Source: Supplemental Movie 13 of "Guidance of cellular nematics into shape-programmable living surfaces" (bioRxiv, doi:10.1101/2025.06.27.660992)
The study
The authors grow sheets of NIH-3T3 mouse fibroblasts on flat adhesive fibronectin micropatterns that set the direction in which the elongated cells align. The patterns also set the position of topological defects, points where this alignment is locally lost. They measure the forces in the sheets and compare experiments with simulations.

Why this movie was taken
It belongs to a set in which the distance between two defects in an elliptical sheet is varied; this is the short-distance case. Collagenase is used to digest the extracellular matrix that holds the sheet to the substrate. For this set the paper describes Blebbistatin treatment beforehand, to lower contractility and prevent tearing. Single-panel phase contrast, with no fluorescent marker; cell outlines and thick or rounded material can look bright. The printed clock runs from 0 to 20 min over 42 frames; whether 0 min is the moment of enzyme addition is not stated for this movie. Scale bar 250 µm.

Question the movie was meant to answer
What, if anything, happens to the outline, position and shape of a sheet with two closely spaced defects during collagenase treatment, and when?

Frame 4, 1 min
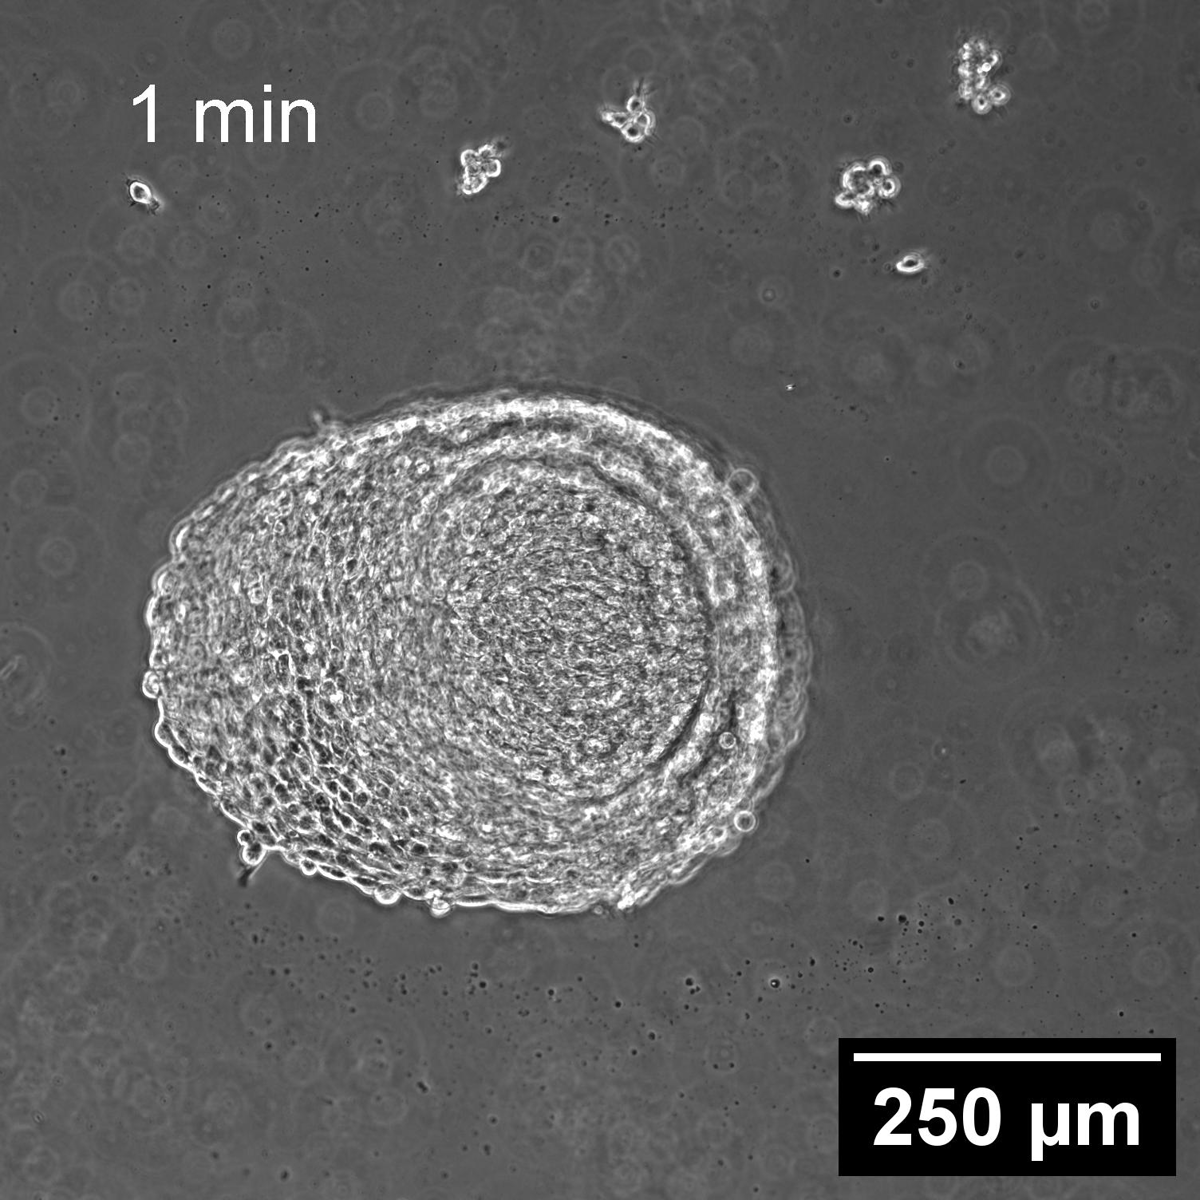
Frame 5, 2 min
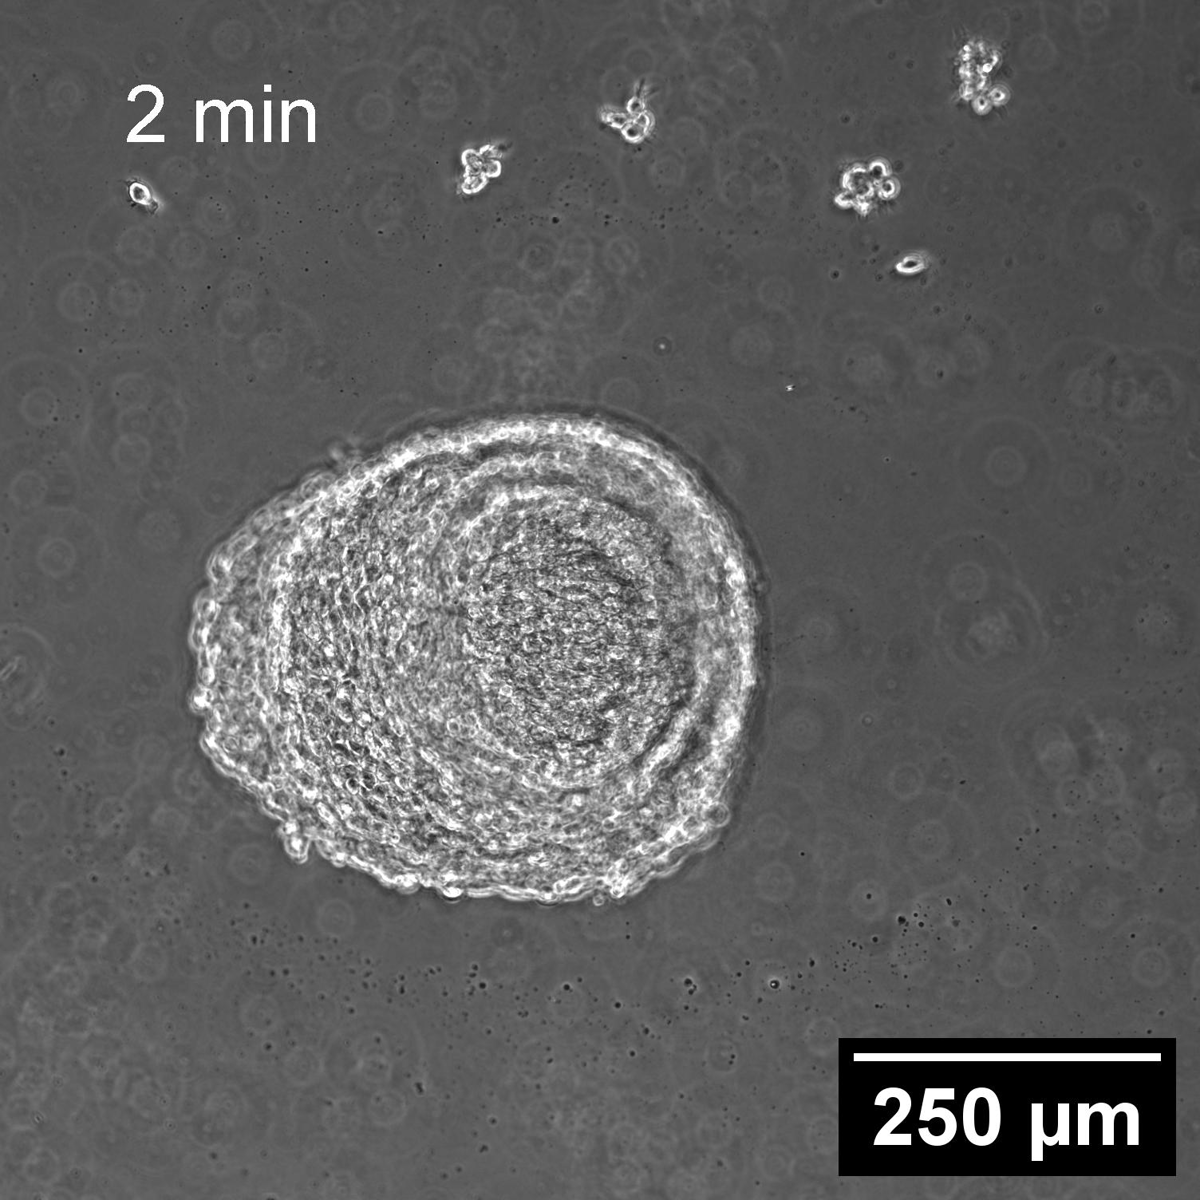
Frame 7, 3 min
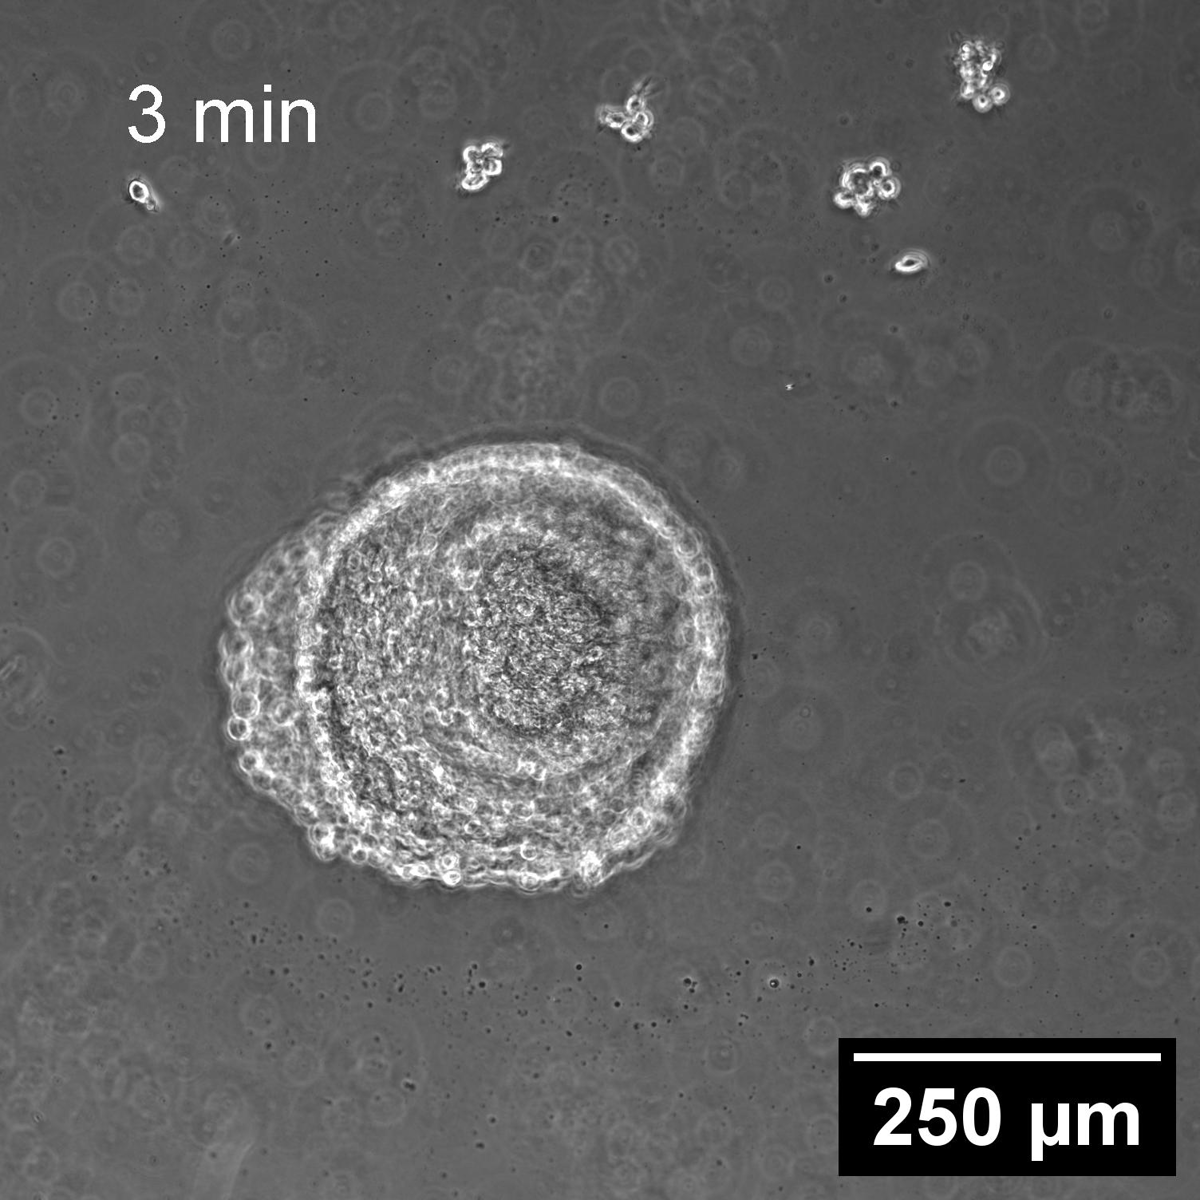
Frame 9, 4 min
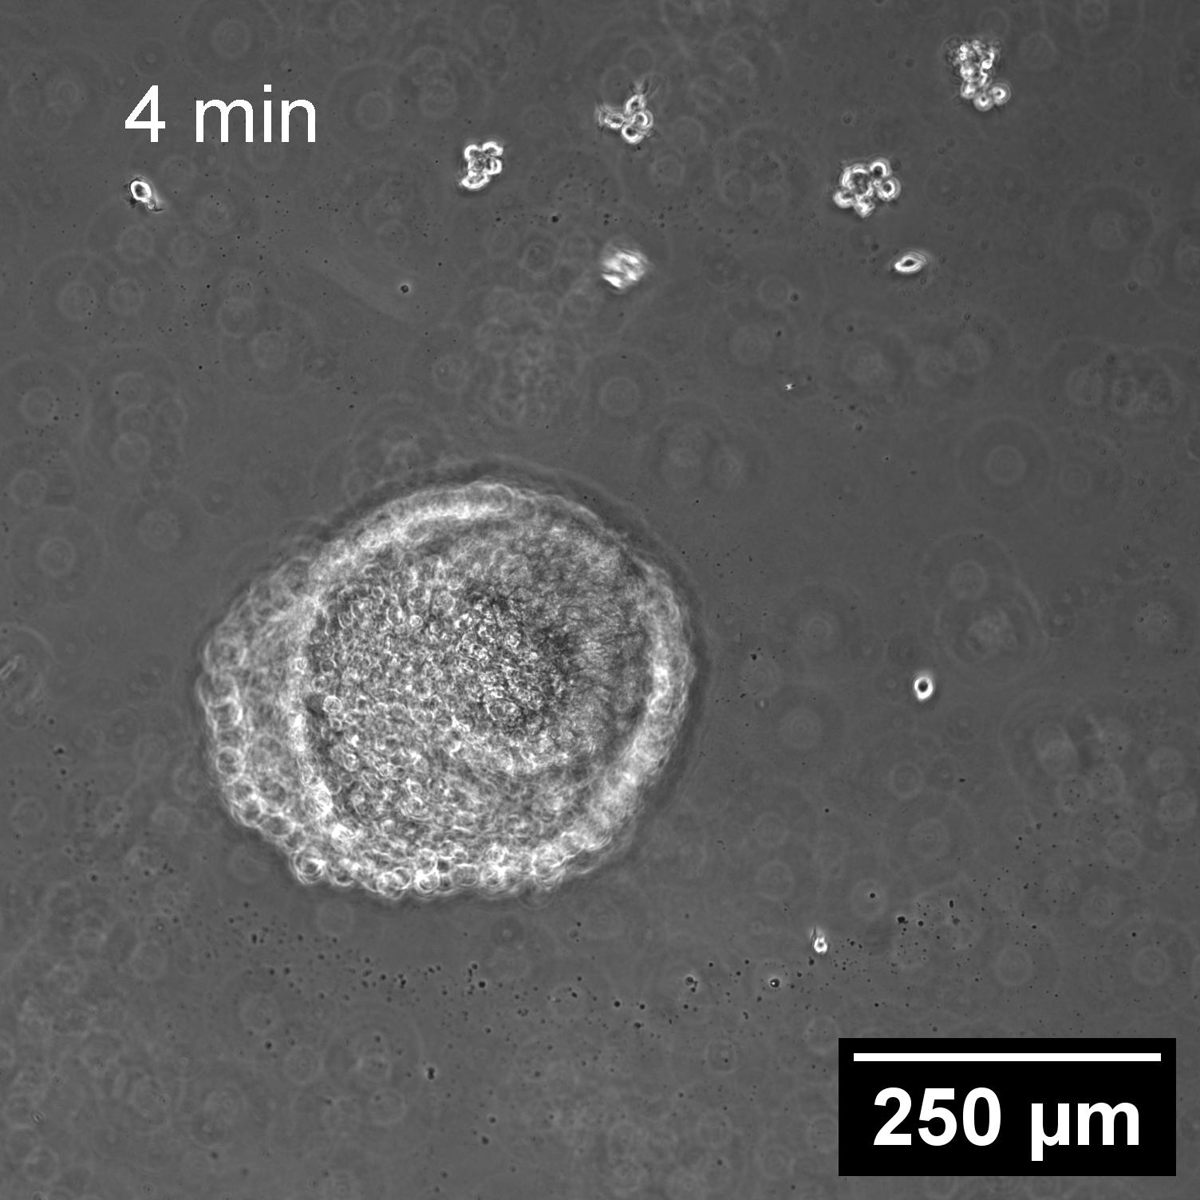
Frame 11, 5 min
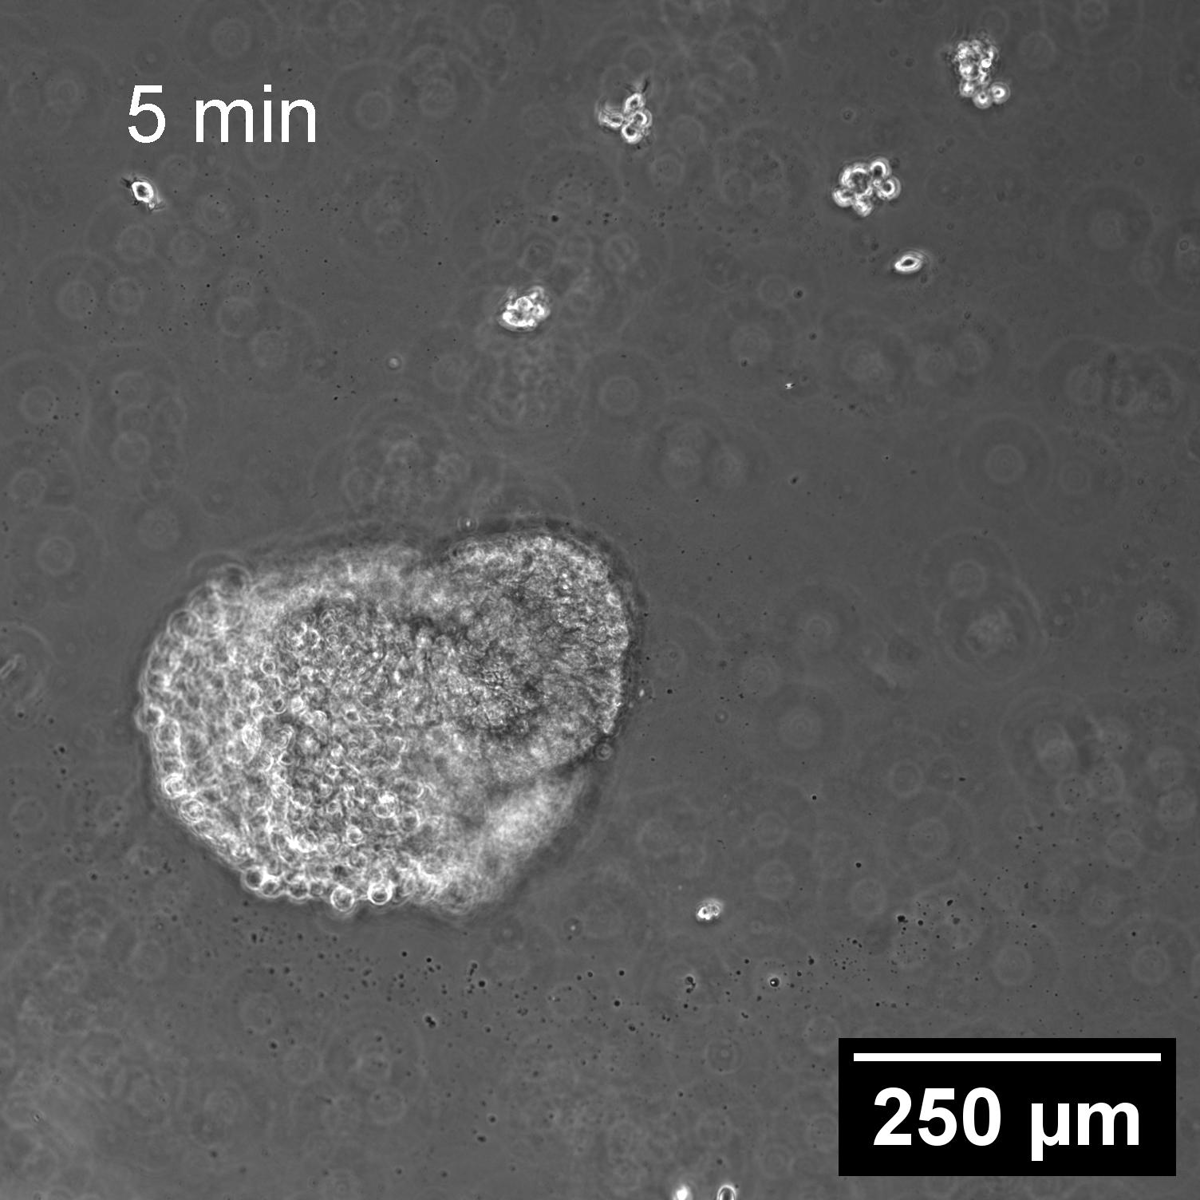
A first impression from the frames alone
Possible hinge: tissue near the original core stays almost in place while the late-end lobe swings. The compact central disc at 1 min lies close to the centre of the starting ellipse. A dark dense patch in the early-end lobe keeps nearly the same position from about 5 to 20 min. The late-end lobe pivots throughout, and in frame 40 its cells look smeared while the early-end lobe stays sharp. The mechanical roles therefore seem reversed: the end whose margin let go first contains the part that later looks most fixed. A residual anchor under the crowded inter-defect core would explain this. It would be a possible link to the defects that the outline alone does not reveal. That the dark patch is the original core is inference.

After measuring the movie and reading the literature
Sheet's middle stays put briefly, then shifts
When enzyme loosens this oval sheet of fibroblasts, the rim pulls in around a middle that keeps its place for about two minutes; the middle then shifts by tens of micrometres as the sheet becomes a cup, and the end that looks fixed later is probably the cup's base rather than a proven point of attachment.

What could not be tested comes first: there is no image of adhesions, no depth and no nuclear label, so no cause is proved, and this is the only short-spacing movie.

The first reader saw one lobe stay almost still while the other swung, and proposed a leftover anchor beneath the core between the defects. There is stillness, but in two periods separated by a shift.

Early. Between the first two frames the right end retracts 43-58 um and the left 16-22 um, while 42 of 255 windows, grouped over a central area about 250 um wide, move under 2.5 um without shrinking. A sheet released at its rim and still held in the middle would look like this. The plateau is brief. The centre point keeps its place for about 2 min, but from the third frame the few static windows are already shortened by 10-12%, and by frames 5-7 the static zone sits about 85 px to the left. Ordinary contraction could give those later steps. Slow centres also occur in 3 of 3 sibling movies measured (S15, S17, S19), so close spacing is not required.

Middle. All 23 of 23 core windows that passed two-way tracking moved 18-74 um between frames 5 and 14, though 33 of 56 failed and correlations were modest. None of 78 windows was static in step 8-9. One anchor lasting from 1 to 20 min is unlikely. In these frames the rim ring opens and the dense base becomes the right-hand outline, which I read as a cup tipping over.

Late. From frame 14 the slowest tissue moves 3 um in 14 min, the dark-patch area 9 um and the lower rim 37 um. The other lobe rotates only about 4 degrees and fits a rigid swing poorly; the frame-40 smear is a small one-frame event. The narrow dense end and wide round-celled end resemble the paper's 300 um cup, so base and mouth are the likelier names for the lobes. Some contact under the base after 6 min remains possible: slow windows persist near one place and the tissue does not float off as in S11. Weight, friction and viewing direction explain it equally well. S15 also has a slow body with moving margins.

The paper shows the cup and its base; in the passages read it does not describe the static centre or tipping. Edge-first peeling with pinned points is published for the same cell line (PMC13274700). The result is mostly ordinary, with a caution against reading these lobes as left and right ends.

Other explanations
A. One residual anchor under the core throughout 1-20 min: about 10%. A new or partial contact under the base after about 6 min: about 25%. For: base windows move 3-9 um in 14 min while debris drifts past; slow windows near (550,600) px persist from step 10-11 onward; tissue stays in the field, unlike S11. Against: 23 of 23 checked core windows shifted 18-74 um between frames 5 and 14, 0 of 78 windows static in step 8-9, and the affine fixed point lies outside the tissue.
B. Force balance, weight or friction only: a contracting body always has a slow point. About 60% for the late phase; about 30% for the early phase, because shrinkage in place from frame 3 fits it while the first-step plateau does not.
C. Projection: a cup seen from above hides vertical motion. Likely contributes (about 50%); not separable without z.
D. Artefact (drift, repeated frames, static background): rejected. Jitter corrected, no repeated frames, and the same matching finds 43-58 um motion at the right end.
E. Specific to short defect spacing: disfavoured; S15 (wide spacing) and the rotated-defect S17 and S19 also show slow centres.

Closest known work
PMC13274700 (opened by keyword passages), 'Actuation of Cell Layers in Three Dimensions'. Same: NIH-3T3 layers on patterned substrate peel from their edges, peeling can stall at points where cells stay pinned (their Fig. S2), and patterned layers take 3D shapes after release. Differs: edges are cut with a scalpel on PDMS, not collagenase on an elliptical two-defect micropattern; the passages read give no displacement map of an unreleased centre. What is left as new is only that map and the reading of the late lobes as base and mouth. Not opened, abstract openings only: PMC6398478 (epithelial detachment driven by contractile stress in tubes) and PMC3599259 (keratinocyte sheets contract in suspension).

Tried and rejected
Dense TV-L1 flow over frames 1-5: leaves moving margin points stuck on background. Automatic dark-spot finder from frame 16 on: mostly hits its box edge. Rigid pivot of the late lobe: poor fit. First S15 late track used whole-pixel steps and gave false zeros; repeated with sub-pixel matching, where the single slowest window (842,674) may be background and drift estimates jump by about 4 px near frames 34-38. A check returned nothing and was replaced by a check. Outline measures after frame 23 include debris. Single-window traces through frames 2-4 are unreliable away from the centre: a backward trace of the late dark patch lands about 45 px from the ellipse centre with a correlation of only 0.34 at one step, so its identity as core tissue is likely, not proved.

